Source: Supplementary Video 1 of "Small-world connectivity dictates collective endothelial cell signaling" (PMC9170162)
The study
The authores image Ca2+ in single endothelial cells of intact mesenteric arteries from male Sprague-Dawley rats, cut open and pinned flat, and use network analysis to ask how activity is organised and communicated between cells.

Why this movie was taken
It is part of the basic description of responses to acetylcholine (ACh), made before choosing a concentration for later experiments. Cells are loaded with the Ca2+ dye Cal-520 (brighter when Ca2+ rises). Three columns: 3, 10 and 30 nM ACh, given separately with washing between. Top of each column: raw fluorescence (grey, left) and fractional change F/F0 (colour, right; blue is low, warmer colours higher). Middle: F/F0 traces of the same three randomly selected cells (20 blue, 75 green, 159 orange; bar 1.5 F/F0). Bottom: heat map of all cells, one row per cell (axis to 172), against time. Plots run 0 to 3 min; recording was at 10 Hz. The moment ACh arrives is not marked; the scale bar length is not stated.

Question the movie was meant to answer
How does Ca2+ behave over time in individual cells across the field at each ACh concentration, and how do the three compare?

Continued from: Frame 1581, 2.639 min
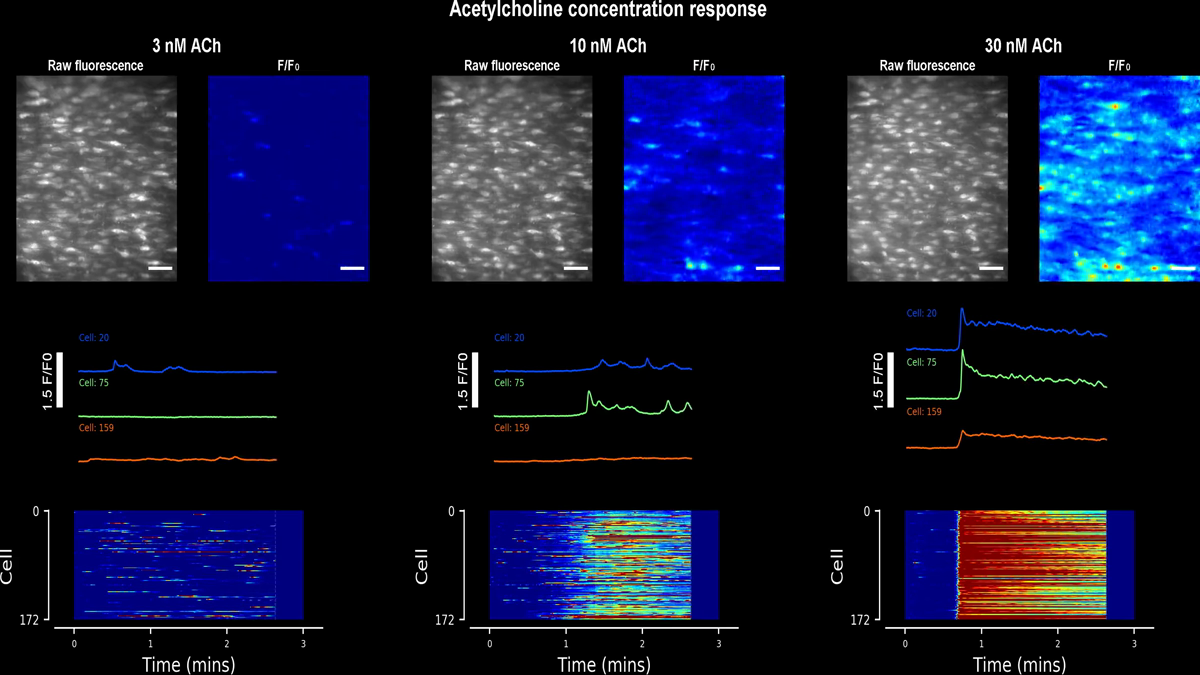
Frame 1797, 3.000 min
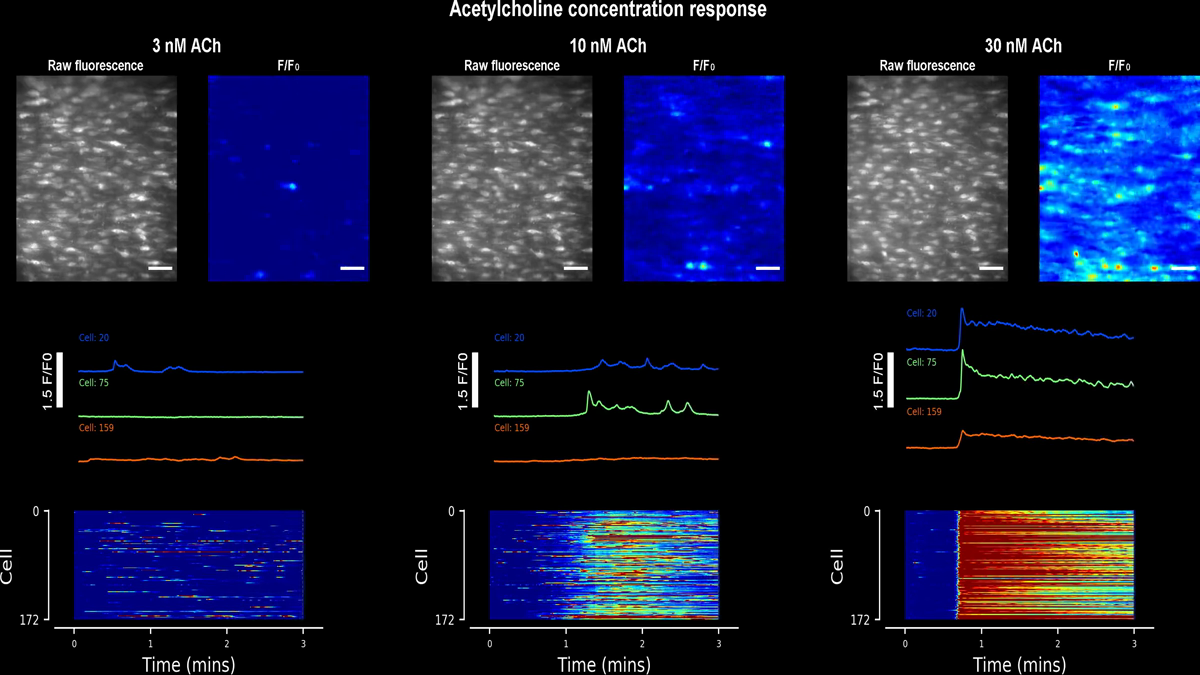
The endothelium ends the recording with three kinds of Ca2+ behaviour, which sum up the comparison. At 30 nM, nine in ten cells or more stay above baseline, but the plateau still sags. Cell 20 keeps just over a quarter of its peak rise, cell 75 a little under a third, and cell 159 a little under half. Ripples in cell 75 stand out more against the lower plateau, perhaps because weaker drive lets single release cycles show.

At 10 nM, more than half of the cells are still weakly raised. Cell 75 falls back to its trough after its 2.6 min spike and stays there for the last 15 s or so. Cell 20 makes a small rise near 2.8 min, one cell flares near 2.94 min and fades, and the sensitive pair remains raised.

At 3 nM, a central cell fires near 2.70 min and again at 3.00 min without recruiting the sheet, so some cells are repeatedly excitable.

More ACh thus recruits more cells, faster and more nearly together. This fits rising IP3 crossing different cellular thresholds; the movie cannot settle how much coupling contributes.

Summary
The endothelium turns ACh into Ca2+ signals. In other work, M3 receptors raise IP3, which releases stored Ca2+; Ca2+ entry can sustain the rise, and the artery relaxes. At rest, a few cells fire out of step.

At 3 nM, activity stays sparse to 3.00 min and cannot be separated from basal firing; most events are brief, but one cell stays raised for about a minute. At 10 nM, several scattered cells brighten from about 0.64 min, just as the 30 nM sheet begins to rise. Recruitment accelerates near 1 min, over four-fifths of cells are active by 1.4 min, and the field signal peaks near 1.8 min, then declines. Release is broken into bursts, with no shared rhythm. At 30 nM, nearly the whole sheet rises within about 3 s near 0.7 min, peaks, then holds a slowly sagging plateau. By 3.00 min, cells 20 and 75 keep between a quarter and a third of their peak rise and cell 159 a little under half.

Probably, more IP3 brings more cells past their release thresholds sooner, while receptor inactivation, store depletion and Ca2+ removal limit the signal.

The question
Individual cells respond differently at every concentration, but rising ACh shifts the sheet from sparse, isolated events (3 nM) to staggered, repeated release in most cells (10 nM), then to a near-synchronous peak and plateau in nearly all (30 nM). Strength rises overall, although cell 20 reaches similar small amplitudes at 3 and 10 nM and cell 159 barely responds to either.

The movie answers this clearly as a description: 0.682 min shows the 30 nM onset, 1.497 min the contrast between concentrations, and 3.000 min the full histories. It answers only partly for latency, because ACh arrival is unmarked; the shared start at 10 and 30 nM, and in two of the companion histamine runs, suggests a fixed arrival. It also leaves open whether 3 nM has any effect. It shows one preparation and does not isolate cell-to-cell communication. The 30 nM rise begins across the sheet within about 2 s, unlike the outward spread in the companion movie of local IP3 release.

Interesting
1. An adjacent pair ranks among the four most active cells of about 170 at every concentration. Across the sheet, cell ranking is closely preserved between 10 and 30 nM (rank correlation 0.83) but hardly between 3 and 10 nM (0.19). Responsiveness to ACh may be a stable cell property, partly separate from spontaneous firing; in rat carotid artery, the most sensitive regions had more M3 receptors (PMC4836367). Moderately confident, since out-of-focus light could help preserve rank. Test with repeated randomised doses, IP3 uncaging to bypass the receptors, then M3 staining of the same cells.

2. Cell 20 leads cell 75 by about 1 s at 30 nM but trails it by about 10 s at 10 nM, and at 3 nM cell 20 fires while cell 75 stays flat. Response order may depend on store filling or neighbour input as well as fixed sensitivity. The reversal is clear in these cells, although onset order over the whole sheet is weakly to moderately conserved. Test by repeating each dose and ranking all cells, then releasing IP3 in chosen neighbours; carbenoxolone and 18β-glycyrrhetinic acid are poor tools because they also block IP3-evoked release (PMC9328419).

3. The sheet is quieter before the 30 nM rise than over the same period at 3 or 10 nM. Earlier stimulation may have lowered excitability, or basal activity may drift. Resting raw brightness also falls from 3 to 10 to 30 nM, as bleaching or dye loss would produce if the runs were made in that order. Low confidence, since run order is unstated and display scaling could differ. Test with randomised order, longer baselines and vehicle-only runs.

